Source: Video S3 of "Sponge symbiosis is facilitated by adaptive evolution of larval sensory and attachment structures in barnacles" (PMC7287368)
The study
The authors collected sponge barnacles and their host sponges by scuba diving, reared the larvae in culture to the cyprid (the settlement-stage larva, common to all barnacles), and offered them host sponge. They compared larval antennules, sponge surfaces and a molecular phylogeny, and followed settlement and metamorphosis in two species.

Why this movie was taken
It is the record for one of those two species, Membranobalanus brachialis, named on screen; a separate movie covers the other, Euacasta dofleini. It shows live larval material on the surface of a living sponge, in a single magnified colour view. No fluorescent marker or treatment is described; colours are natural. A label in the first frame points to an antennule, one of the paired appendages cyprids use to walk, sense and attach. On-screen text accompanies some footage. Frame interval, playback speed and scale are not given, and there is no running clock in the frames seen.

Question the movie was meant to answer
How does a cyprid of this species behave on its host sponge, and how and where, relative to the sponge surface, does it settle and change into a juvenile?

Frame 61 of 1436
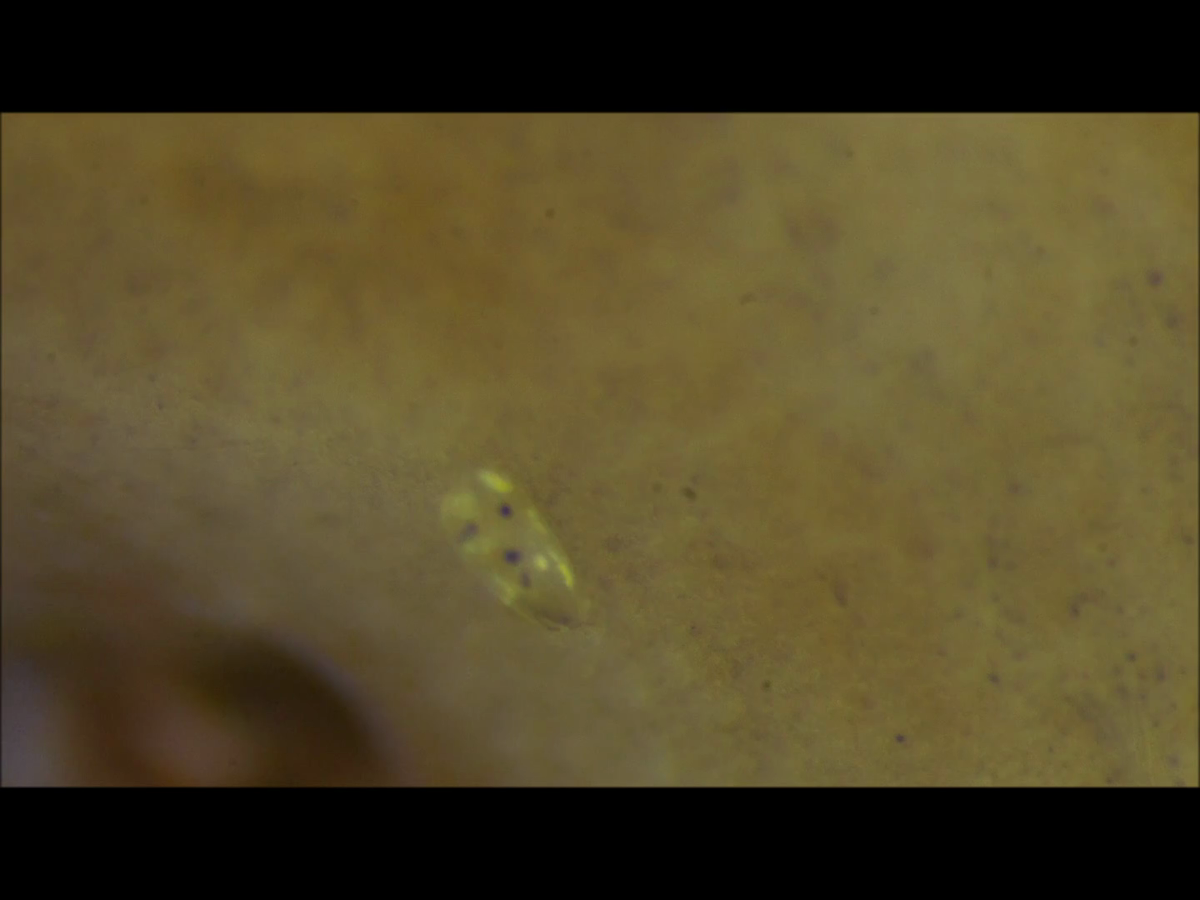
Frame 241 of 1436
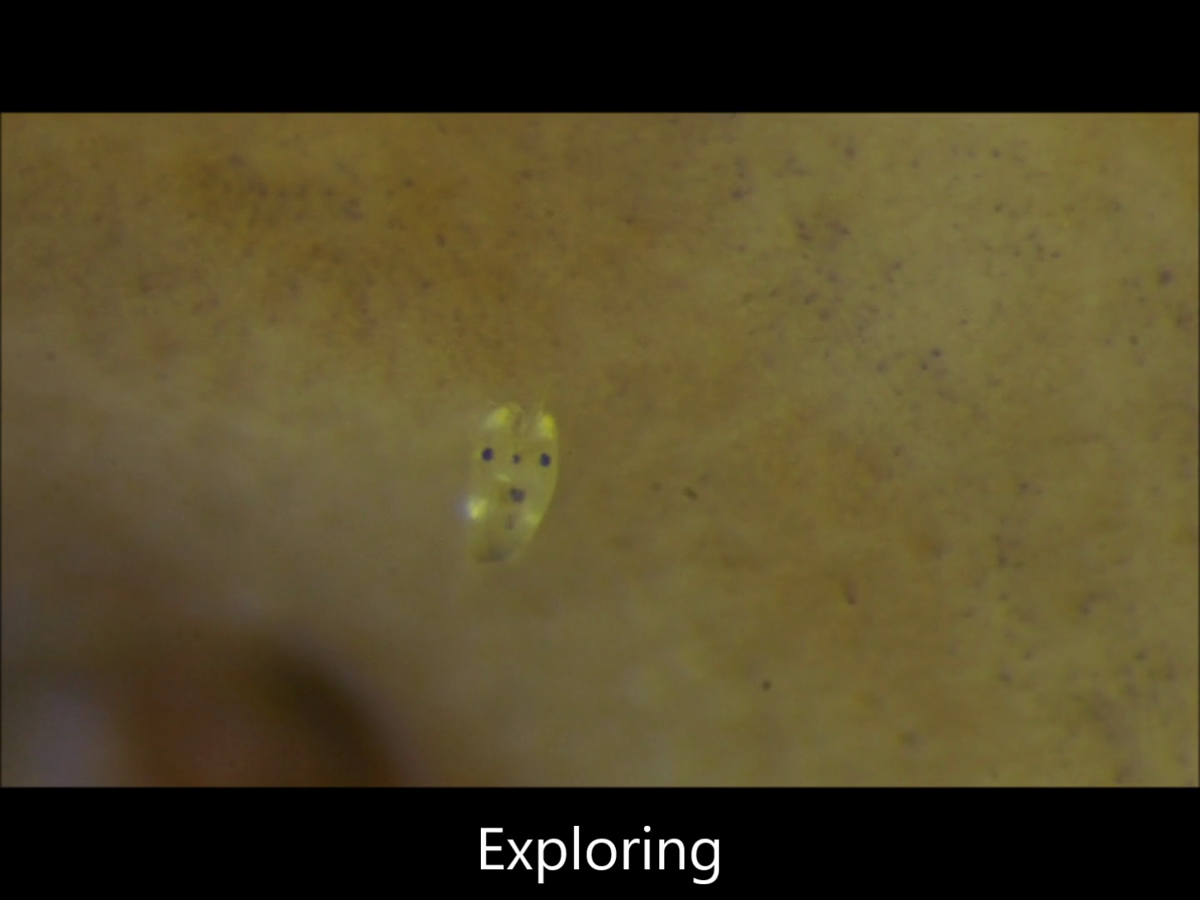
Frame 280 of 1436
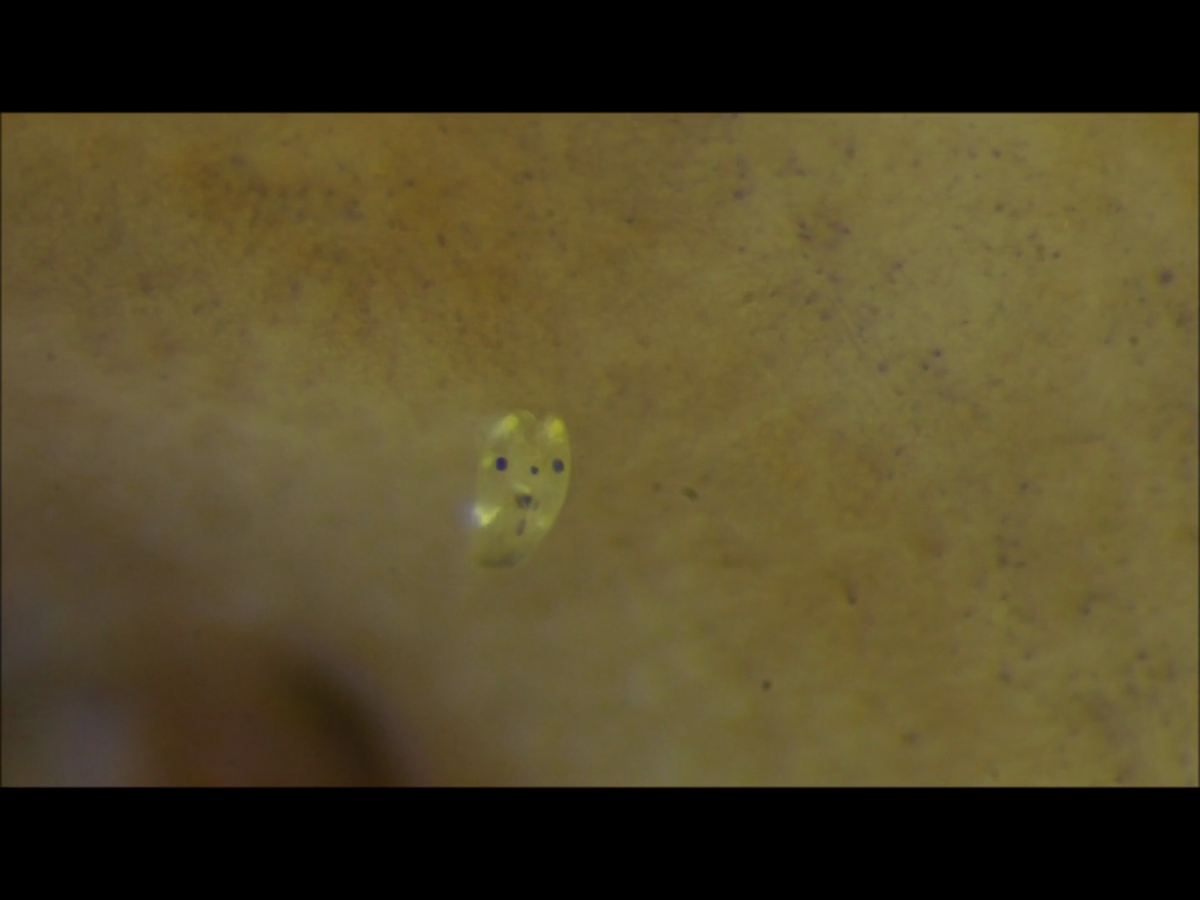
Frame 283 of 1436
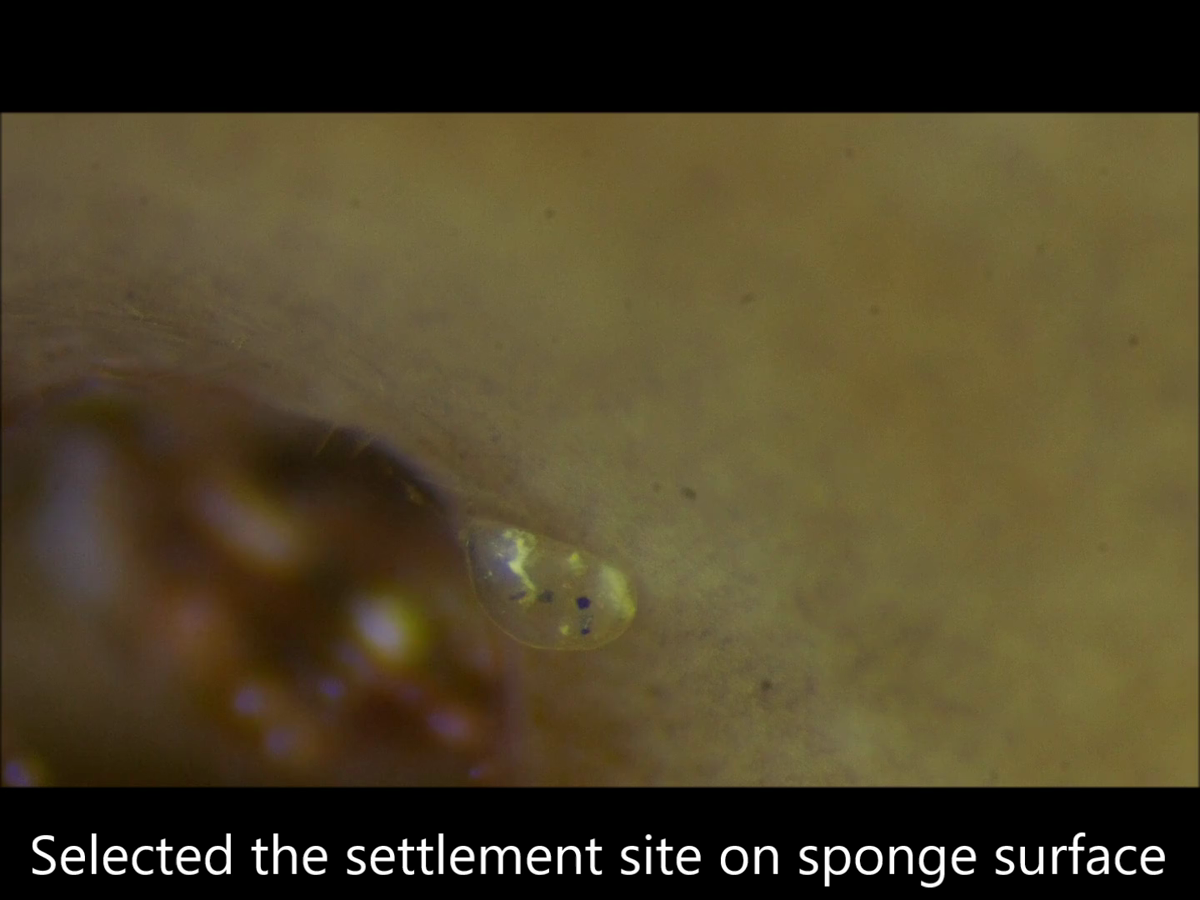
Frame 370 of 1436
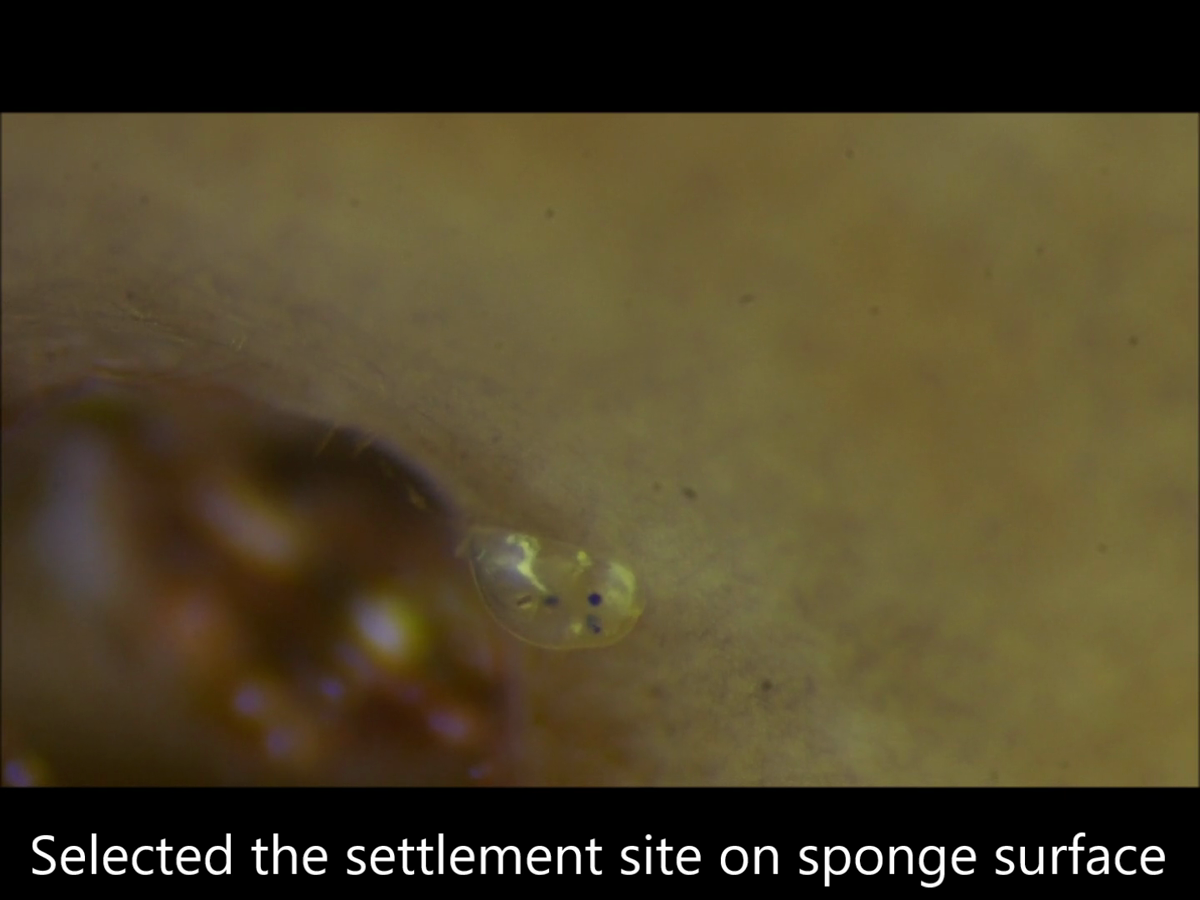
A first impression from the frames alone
The larva comes near the occupied opening, moves off, then returns and settles at its rim. At 61-82 the cyprid is close to the opening. By 241-280 it is slightly farther away and pivoting over one patch. At 283 it lies against the rim and stays there. The return was cut out. Ending at the same landmark after leaving it is more specific than stopping at the first soft skin met. Other barnacles carry adult settlement proteins, so a cue from the resident is plausible here. Outflow, softer rim skin, a texture edge or chance are equally open with one larva. Living beside an adult would help a species that must mate with near neighbours.

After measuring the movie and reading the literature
Larva settles beside a probably occupied barnacle opening
One sponge-barnacle larva (1 of 1 filmed) searched about two-thirds of a body length from an opening that probably houses a living barnacle, edged away, and after a cut in the film is seen settled with its tail end against what is very probably the same opening; whether the resident or the rim drew it there was not tested.

The central question, whether a resident barnacle draws the larva to settle beside it, cannot be tested in this material: there is one larva, no empty or artificial opening, and none of the three other movies offers a comparable case. The return is also not on film. What remains is a description of one event.

A barnacle cyprid has one irreversible choice, so where it stops matters. Here a Membranobalanus brachialis larva searches a sponge beside a large opening. While the sponge image drifts only about 10 pixels, its nearest edge goes from about 0.7 body length from the blurred edge of the opening to rather more than one, and its centre moves off by about 0.4 body length. It faces away and does not touch the rim. 'Close, then farther' is right but modest.

The film is then cut. Dark specks that seem to link the clips are dust in the optics, and a first three-patch match was inconclusive. With dust blanked, 12 of 12 sponge patches agree on one displacement, above a mirror-image null, at the same scale. The sponge area is therefore the same and the opening very probably so, although the rim lies just outside the matched field. The net move is about two body lengths.

The settled posture changes the description. The tail meets the rim; the front end, with the antennules it attaches by, points outward about a body length away. Later the embedding body lies clear of the rim, by eye and in changed views.

The opening probably holds a living barnacle: hairs line it, and glossy parts inside move while the sponge is still. That movement is in one of three clips; in the other two nothing moves. The resident's species is unknown.

Chance is not improbable: sponge pieces were small, search lasted up to hours, and a landmark is an easy place to film (last point inferred). Adult barnacles attract larvae of their own species in intertidal barnacles, but reports on coral and fire-coral barnacles do not fit that model simply, and one species did not prefer very close neighbours.

Figure 4, the only figure of this experiment, shows the settled larva cropped to a sliver of probable rim; the text mentions no neighbour. The event is genuine and undiscussed, but an anecdote. The useful test is to count many settlers around live, emptied, artificial and absent openings, scoring antennule position rather than body edge.

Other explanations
1. Cue from the resident (settlement protein or waterborne signal), about 25%. For: adults attract larvae of their own species in intertidal barnacles; a living resident is likely. Against: no empty-opening control; resident's species unknown; the larva moved off on film; attachment end is about a body length from the rim; coral-barnacle authors say the adult protein hypothesis does not seem to explain settlement there; a fire-coral barnacle did not prefer settling very close to its own kind.
2. Rim texture, edge or water flow, with or without a resident, about 20%. For: the body lies against a physical edge; the paper says barnacles mostly occur on the inhalant side. Against: neither texture nor flow was measured; the contact is made by the tail, not the antennules.
3. The cut joins different larvae, or the rim itself moved to the larva, about 5%. For: the return is not filmed; rim position is extrapolated. Against: sponge texture agrees in 12 of 12 patches and places the larva ~2 body lengths from its last filmed spot, so a moving rim alone does not explain it.

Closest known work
PMC4849580 (opened, passages), nearest for the idea: adult Semibalanus balanoides raise recruitment by 44% and adults attract larvae by chemical and visual cues. Same: settlement beside adults. Differs: free-living intertidal species, controlled counts.
PMC9254672 (opened, passages), nearest symbiotic case: fire-coral barnacle Wanella milleporae; discusses settling within mating range but larvae did not prefer settling extremely close to their own species. Differs in host and in direction.
PMC10267106 (opened, passages): coral barnacles; host, rather than adult protein, seems to govern settlement.
PMC7287368 (opened, full text): the source; same larva, neighbour not mentioned.
PMC4951644 (search result only): settlement-inducing protein in Amphibalanus amphitrite.
PMC6728363 (keyword search in the paper, no match): new Membranobalanus species.
Left as new: one filmed instance in a sponge-embedded barnacle of settlement against a probably occupied opening, tail to the rim.

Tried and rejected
Aligning clips by dark specks: rejected, they are fixed to the camera. First three-patch texture alignment: inconclusive, 1 of 3; replaced by the dust-blanked version, 12 of 12. Camera drift as cause of the withdrawal: rejected, ~10 px against ~60 px. Passive hole: judged unlikely from hairs and movement, though movement is in only 1 of 3 clips. Alignment of 283 to 373: only about 8 of 12 patches agreed, several at mirror-null level, so movement across that cut is not quantified. Scripts in checks failed and a check returned nothing; each was redone in another form.

